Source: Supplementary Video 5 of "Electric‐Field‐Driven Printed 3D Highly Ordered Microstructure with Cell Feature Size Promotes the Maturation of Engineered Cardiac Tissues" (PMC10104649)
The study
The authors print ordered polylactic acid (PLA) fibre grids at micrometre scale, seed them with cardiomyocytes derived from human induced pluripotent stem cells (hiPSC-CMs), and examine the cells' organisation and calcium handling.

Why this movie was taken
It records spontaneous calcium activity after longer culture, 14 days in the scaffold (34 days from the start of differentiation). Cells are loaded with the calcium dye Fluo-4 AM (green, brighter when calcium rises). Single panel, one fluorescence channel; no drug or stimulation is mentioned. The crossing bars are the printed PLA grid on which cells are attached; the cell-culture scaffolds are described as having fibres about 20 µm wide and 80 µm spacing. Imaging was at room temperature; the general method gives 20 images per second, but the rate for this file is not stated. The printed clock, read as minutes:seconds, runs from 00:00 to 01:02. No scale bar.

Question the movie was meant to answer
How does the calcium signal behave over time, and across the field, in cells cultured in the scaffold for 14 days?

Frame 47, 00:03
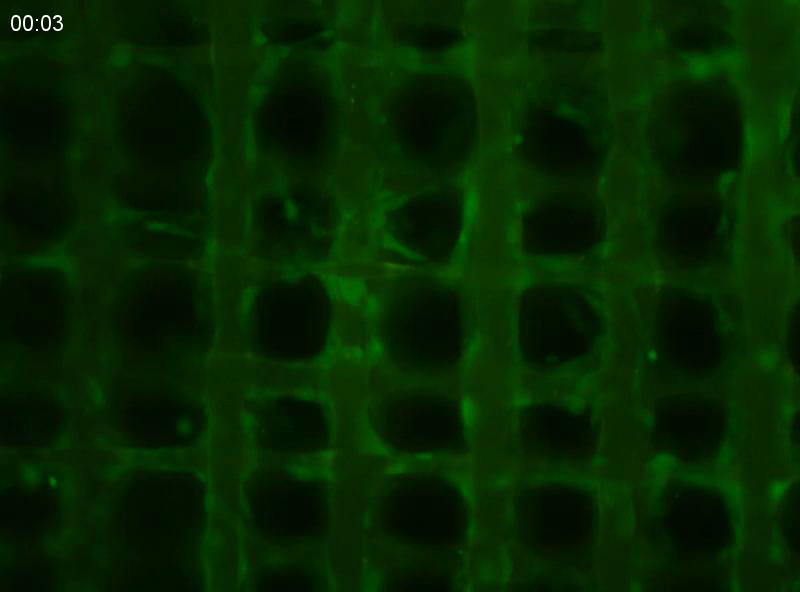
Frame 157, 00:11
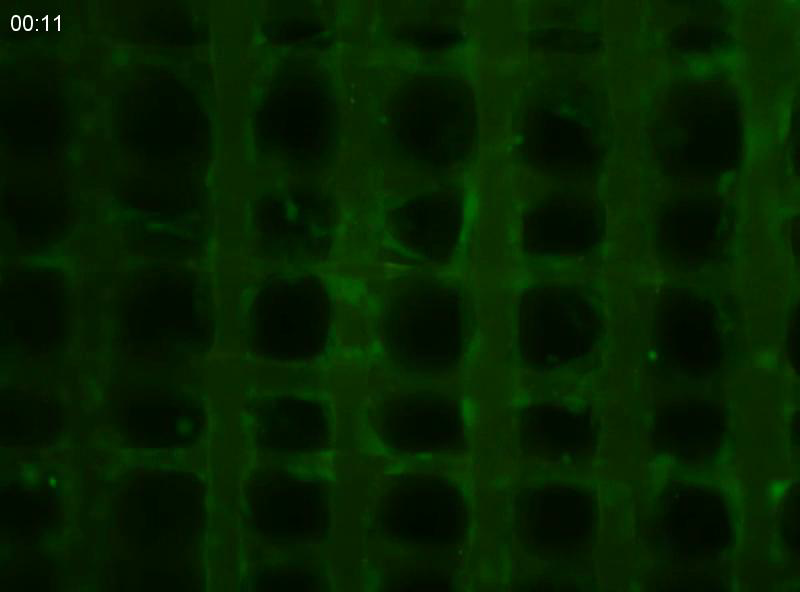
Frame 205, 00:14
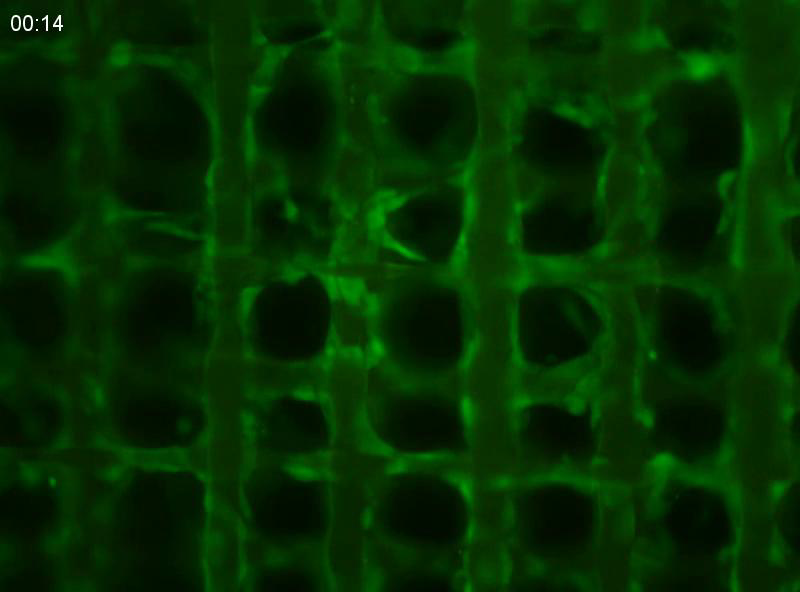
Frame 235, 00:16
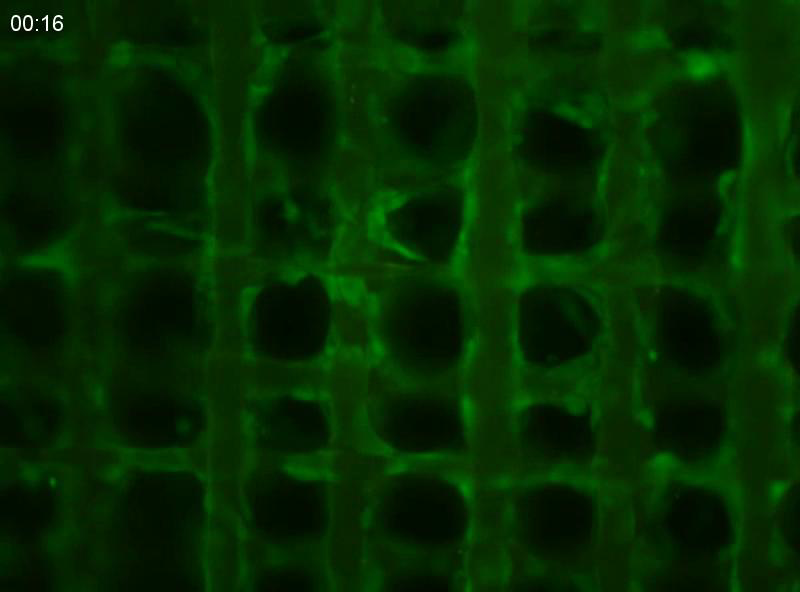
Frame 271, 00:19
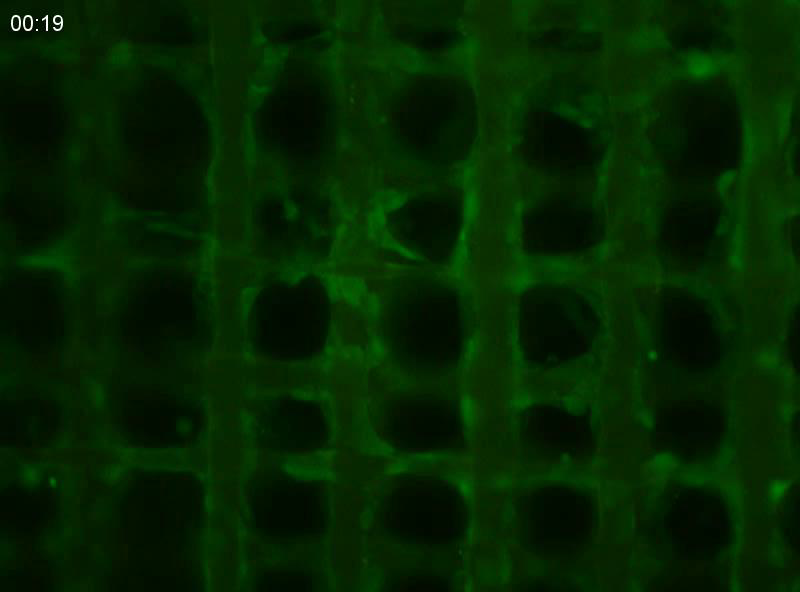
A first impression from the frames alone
The shared pacemaker slows by about half in one minute, smoothly from the first beats. Frames: twenty upstrokes. The interval lengthens from about 34 recorded frames (2.4 s) to about 50 (3.6 s) with no skipped or extra beat, and it flattens over the last few cycles. Nothing in the background explains a change this large. The drift is already under way early in the recording, which suggests a relaxation set off by starting to image (cooling after removal from the incubator, excitation light or dye effects), not a stable intrinsic rate. Established: lower temperature and weaker pacemaker currents slow spontaneous hiPSC-CM firing. Inference: a single minute-long rate would therefore describe the recording conditions as much as tissue maturity. The cause cannot be separated here.

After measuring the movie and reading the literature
Heart-cell beating slows as calcium filming proceeds
In both independent calcium films of lab-grown heart cells on printed grids, the shared beat slowed steadily while being recorded, and in one it also paused for about 13 seconds; the cause was not tested.

The slowing is real, but its cause is untested. It appears in 2 of 2 independent calcium recordings.

In the 14-day culture, 20 shared beats give intervals rising from 33.4 to 50.3 frames, or 25.3 to 16.7 beats per minute. The interval grows by half; the rate falls by a third. All 64 tiles of the field slow alike, so one shared rhythm is changing, with no skipped beat. A saturating curve fits better than a straight line, but its time constant, 29 or 52 s depending on what is fitted, is loosely known.

The 8-day culture starts at a similar interval, 2.3 s, slows to 4.7 s over 15 beats, stops for 13.6 s, then beats every 6-9 s. Supplementary Video 4 is that same recording in false colour, so the sample stays at two.

Uneven frame timing would stretch beats and gaps alike. It does not: in the 8-day movie the calcium signal hardly widens while the gap grows severalfold, and in the 14-day movie the decay lengthens by 8-14% against 51% for the interval. Mainly the wait before the next beat lengthens.

Why is an inference. The test that would decide it, the same field with the lamp off, without dye, or at a logged temperature, does not exist in these files. Light acting on dye-loaded cells is my leading candidate at about 40%: both files bleach (21-22% and 30-36% at matched phase) and the more bleached one slows more, but two recordings cannot separate light from elapsed time. My check for light switching on at the first frame was split: the 8-day movie's first frame is dim everywhere, the 14-day movie's is not. Cooling is weakened by a study in which beat shape stretches with period, but that study measured motion, and the slight decay widening in the 14-day movie, plus a weak late-decay trend in the 8-day one, fit some cooling. Rundown after the switch to Ringer's and natural drift also remain. The first reader was right that the cause cannot be separated.

The source paper plots the trend without discussing it. Figure 5d's widening dots match the first 15 beats of the 8-day movie and end just before the pause; Figure S9b best fits later, slower beats of the 14-day movie. The text stresses synchrony and 'orchestrated frequency'. Synchrony stands; a steady rate does not.

Temperature dependence (PMC10098744) and dye phototoxicity are known in these cells. What is left is a minute-scale drift in two recordings: a caution to compare rate and kinetics at matched times.

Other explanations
1. Rundown after the change to HEPES Ringer's and Fluo-4 buffering, without light (about 25%). For: three washes after 30-45 min dye; S3 becomes irregular. Against: would have to be caught in its early phase in both files. Not excluded.
2. Cooling after leaving the incubator (about 20%). For: room-temperature imaging; hiPSC-CM rate falls with temperature (78/min at 36 C, 29 at 24 C, mean stop temperature 20.7 C; PMC10098744); S5's decay widens slightly, as cooling would predict. Against: in that paper beat shape roughly scales with period, while S3's transient does not; but that is motion, not calcium. A drop of about 2 C in 50 s would be needed for S5 (inference from one example group). Not excluded for S5.
3. Intrinsic drift or rate wandering (about 12%). For: only two recordings. Against: same direction in 2 of 2. Not excluded.
4. Uneven frame acquisition (about 3%). Against: would stretch transients and intervals alike; S3 does not, S5 stretches 8-14% against 51%. Figure S9a stamps 28.58/29.23/31.61 s fall at diastole, peak, diastole on the 14-fps clock. Stated 20 Hz disagrees with 14 fps, so absolute seconds rest on the printed clock.
5. Bleaching or display scaling as the cause of the timing: excluded; onsets are per-beat half-rise crossings.

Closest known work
Nearest opened: PMC10098744: hiPSC-CM beating rate falls linearly on cooling, with shape roughly scaling with period. Same: rate is set by recording conditions. Differs: equilibrated temperatures, motion sensor, no drift within a minute. Left as new here: only the minute-scale drift in 2 of 2 Fluo-4 recordings, its cause untested.
PMC9332902 (opened): calcium and voltage dyes can be phototoxic and limit recording time in hiPSC-CMs; no minute-scale rate decline in passages read.
PMC5754453 (opened): Fluo-4 hiPSC-CMs at 37 C, 22 +/- 10.8 beats/min; warns of bleaching and phototoxicity; no drift in passages read.
PMC5673656 (opened): cites dye photodynamic damage in cardiomyocytes.
PMC10487143 (opened): review naming phototoxicity and bleaching.
PMC8721037 (opened): red light had no effect on control mouse embryoid bodies; no calcium dye, so not a test here.
PMC8446431 (opened): not informative on drift.
PMC8718804, PMC11567556: abstracts only, not opened; phototoxicity in other cells.

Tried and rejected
Duplicate frames: none in kept frames of three movies. Local slowing: rejected by tile grid in S5. Hidden beat in S3's pause: none in the field trace; largest detrended tile excursion 16% of the next beat's, a weak test. Background loss of 37-40%: withdrawn, mixed phases; diastole-matched values in a check. S5 24-frame-window fall time: insensitive, replaced by a check. Light onset at frame 1: seen in S3, not in S5 (1 of 2). Strict sparing of decay: not upheld in S5. S4 as replicate: rejected. Ten searches, titles and abstracts only: no paper reporting this decline found.

